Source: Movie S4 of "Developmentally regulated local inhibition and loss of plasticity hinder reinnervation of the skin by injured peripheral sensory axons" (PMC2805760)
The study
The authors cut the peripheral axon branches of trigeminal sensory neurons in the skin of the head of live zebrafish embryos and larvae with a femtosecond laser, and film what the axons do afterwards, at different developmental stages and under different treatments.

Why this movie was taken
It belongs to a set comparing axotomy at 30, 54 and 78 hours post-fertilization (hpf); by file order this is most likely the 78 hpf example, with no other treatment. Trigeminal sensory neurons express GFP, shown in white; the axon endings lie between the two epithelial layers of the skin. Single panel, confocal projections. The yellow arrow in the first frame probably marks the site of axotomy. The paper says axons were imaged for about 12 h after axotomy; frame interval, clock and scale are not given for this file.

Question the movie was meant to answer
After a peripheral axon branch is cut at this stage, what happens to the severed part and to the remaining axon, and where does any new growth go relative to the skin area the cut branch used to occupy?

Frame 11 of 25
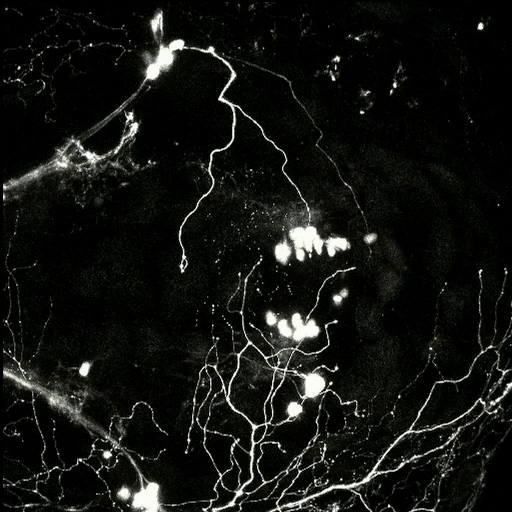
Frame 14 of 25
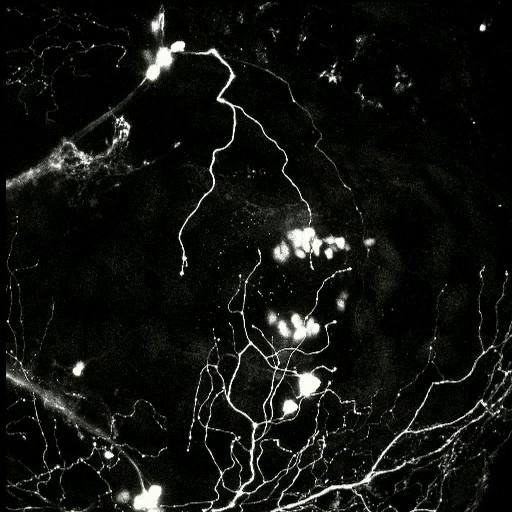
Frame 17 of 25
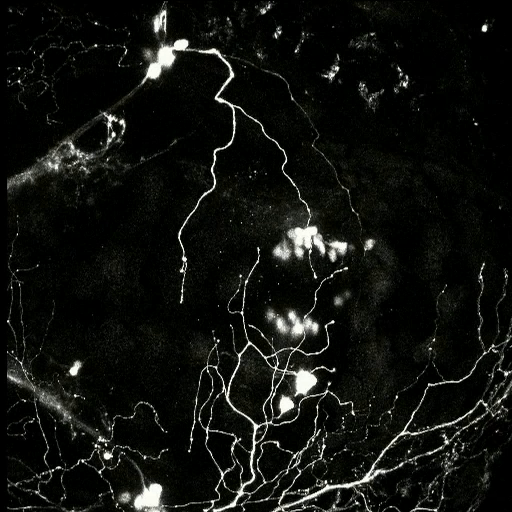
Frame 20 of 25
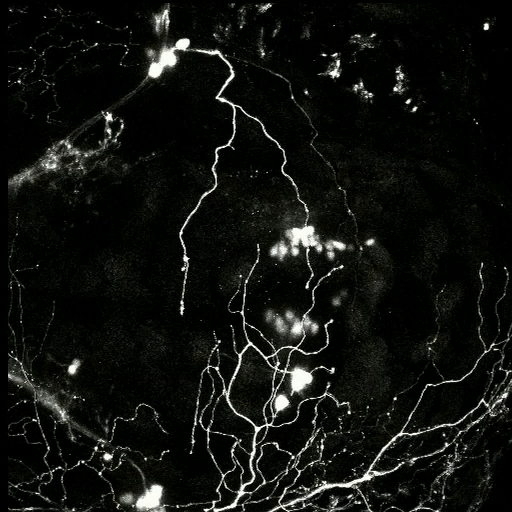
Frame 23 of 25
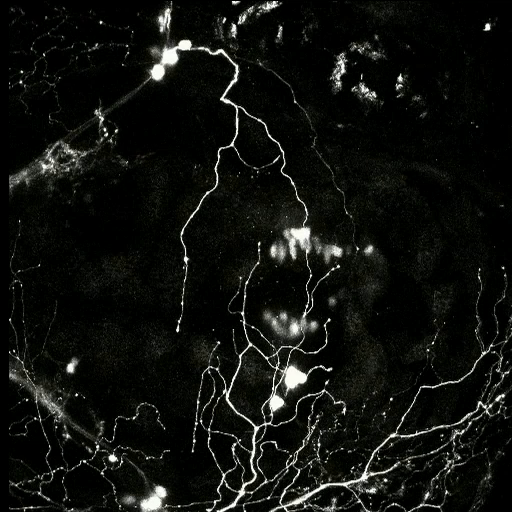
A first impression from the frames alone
Injured axons grow past the likely midline into skin near the opposing arbor while their own vacated skin stays empty. Seen: the twig beyond the arrow and the branch beneath the upper cell cluster both lengthen toward the opposing arbor, running along opposite margins of the vacated area. By the end both tips lie at or beyond the line halfway between the two ganglia and the two deep cell clusters. The opposing arbor's tips near that line barely move. Inference: the skin seems able to support growth, but the direction is opposite to gap filling. Denervated skin may be less permissive than innervated skin, or each tip may simply continue along its earlier heading. The injured side also gains more length than its uncut neighbour, which fits an injury-induced growth state but does not prove it. Crossing the midline rests on symmetry in a projection.

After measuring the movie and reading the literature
Cut skin nerve regrows around its old territory
After one branch of a fish skin nerve is cut, two of the neuron's three growing branches lengthen just outside the edges of the emptied skin and a third only crosses its tip, which is what the source paper already reports using this same movie.

Trigeminal sensory neurons of larval zebrafish spread bare axon endings through the skin of the head. Here one main branch is cut, probably at 78 hpf. The severed part turns to beads in frames 8-10 and is later cleared. Where does the injured neuron then grow?

What this movie cannot test comes first. It has no uncut sibling, no treatment and no depth, so the cause of the growth and of its direction is untested here.

What is seen, in one animal: three branches of the injured neuron grow. Two of the three, both spared by the cut, lengthen along opposite margins, by about 92 and 57 px. Against the paper's shaded territory mapped onto the movie, none of the left path and 4% of the right path lies inside. My first test of this was circular and is withdrawn. In the repeat no clustered debris lies outboard of either path, although a convex hull stretched by stray beads took in 4 of 7 left points in frame 8 and none in frame 9. The third branch sprouts from the cut bend and crosses the territory's apex, with about 43% of its path inside by my mapping. An opposing axon also stands in the gap and creeps forward 17 px. So the old territory is largely avoided, not strictly empty.

Passing the likely midline is not a new behaviour. The cut arbor had already reached beyond it: 21 of 80 debris beads lay past that line, and so does the published territory.

The best explanation, inferred, is the paper's own: injury restarts growth, and the former territory is inhibitory. The movie is Fig. 2G-I, and the text names skirting the edge as a form of avoidance. Its groups, isolated neurons and pathway block support this. By eye, 2 of 3 other later-stage movies show avoidance and one could not be judged; the 30 hpf movie shows growth into the gap. A later paper repeats the avoidance. From this movie alone, each tip simply keeping its heading cannot be excluded.

One detail remains. The published tracing ends the right branch near its pre-cut level, while the movie shows about 50 px more, beside and then onto an opposing axon. That is one event in a flat projection, and may be a crossing at different depths. Overall the finding is real in the main and already published.

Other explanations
1. Persistent heading. About 15% as the whole account, more as a contributor. For: 2 of 2 spared branches start at the margins and run fairly straight. Against: 1 of 2 tips changes heading (left: outward until frame 8, then parallel to the edge), and the right tip turns toward the gap side about frame 19, which fits neither idea neatly. Not modelled.
2. Ordinary growth, not injury-driven. About 10%; untested here. For: 1 of 2 opposing tips also advances (17 px). Against: 92 and 57 px is larger, and uninjured 78 hpf tips average about -0.1 to 0.5 um/h.
3. Competition from opposing axons. About 5%. Against: isolated neurons with no neighbours still avoid the gap.
4. Right branch merely uncovered as the bright cluster fades. True for its start only; frames 12-23 show an advancing tip.
5. Drift or skin stretching. Rejected: about 4 px.

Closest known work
PMC2805760 (source, opened): nearest. Same movie, same avoidance and edge-skirting, with group statistics. Left as new: only the untraced end of the right branch beside an opposing axon, 1 event.
PMC3101194 (opened, passages read): trigeminal and tail-fin axons regrow a little after precise axotomy at 78 hpf and avoid denervated skin; keratinocyte damage overcomes it. Same avoidance, different sites and treatments.
PMC3780720 (opened by keyword search only, no match).
PMC11007315 (title and abstract only, not opened): mouse collateral sprouting into denervated skin; opposite direction.

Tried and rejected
The a check hull test is withdrawn as circular (window cut off both paths); a check replaces it. Its frame 8 hull is itself distorted by stray beads at x~131-155, so the row-wise debris limits and the mapped published territory carry the claim; that map uses hand-read points. Debris detection misses dim beads and some hidden by bright cells. Component-based tip tracking was unstable on the left twig, so a gap-tolerant row profile replaced it; that profile failed for the right branch after frame 15 (stuck at 311 on an opposing axon), so later positions are by eye. The vanished-skeleton map missed much of the cut arbor. No time per frame, so no rates. Searches found nothing on crossing to the opposing arbor, weak evidence of absence.

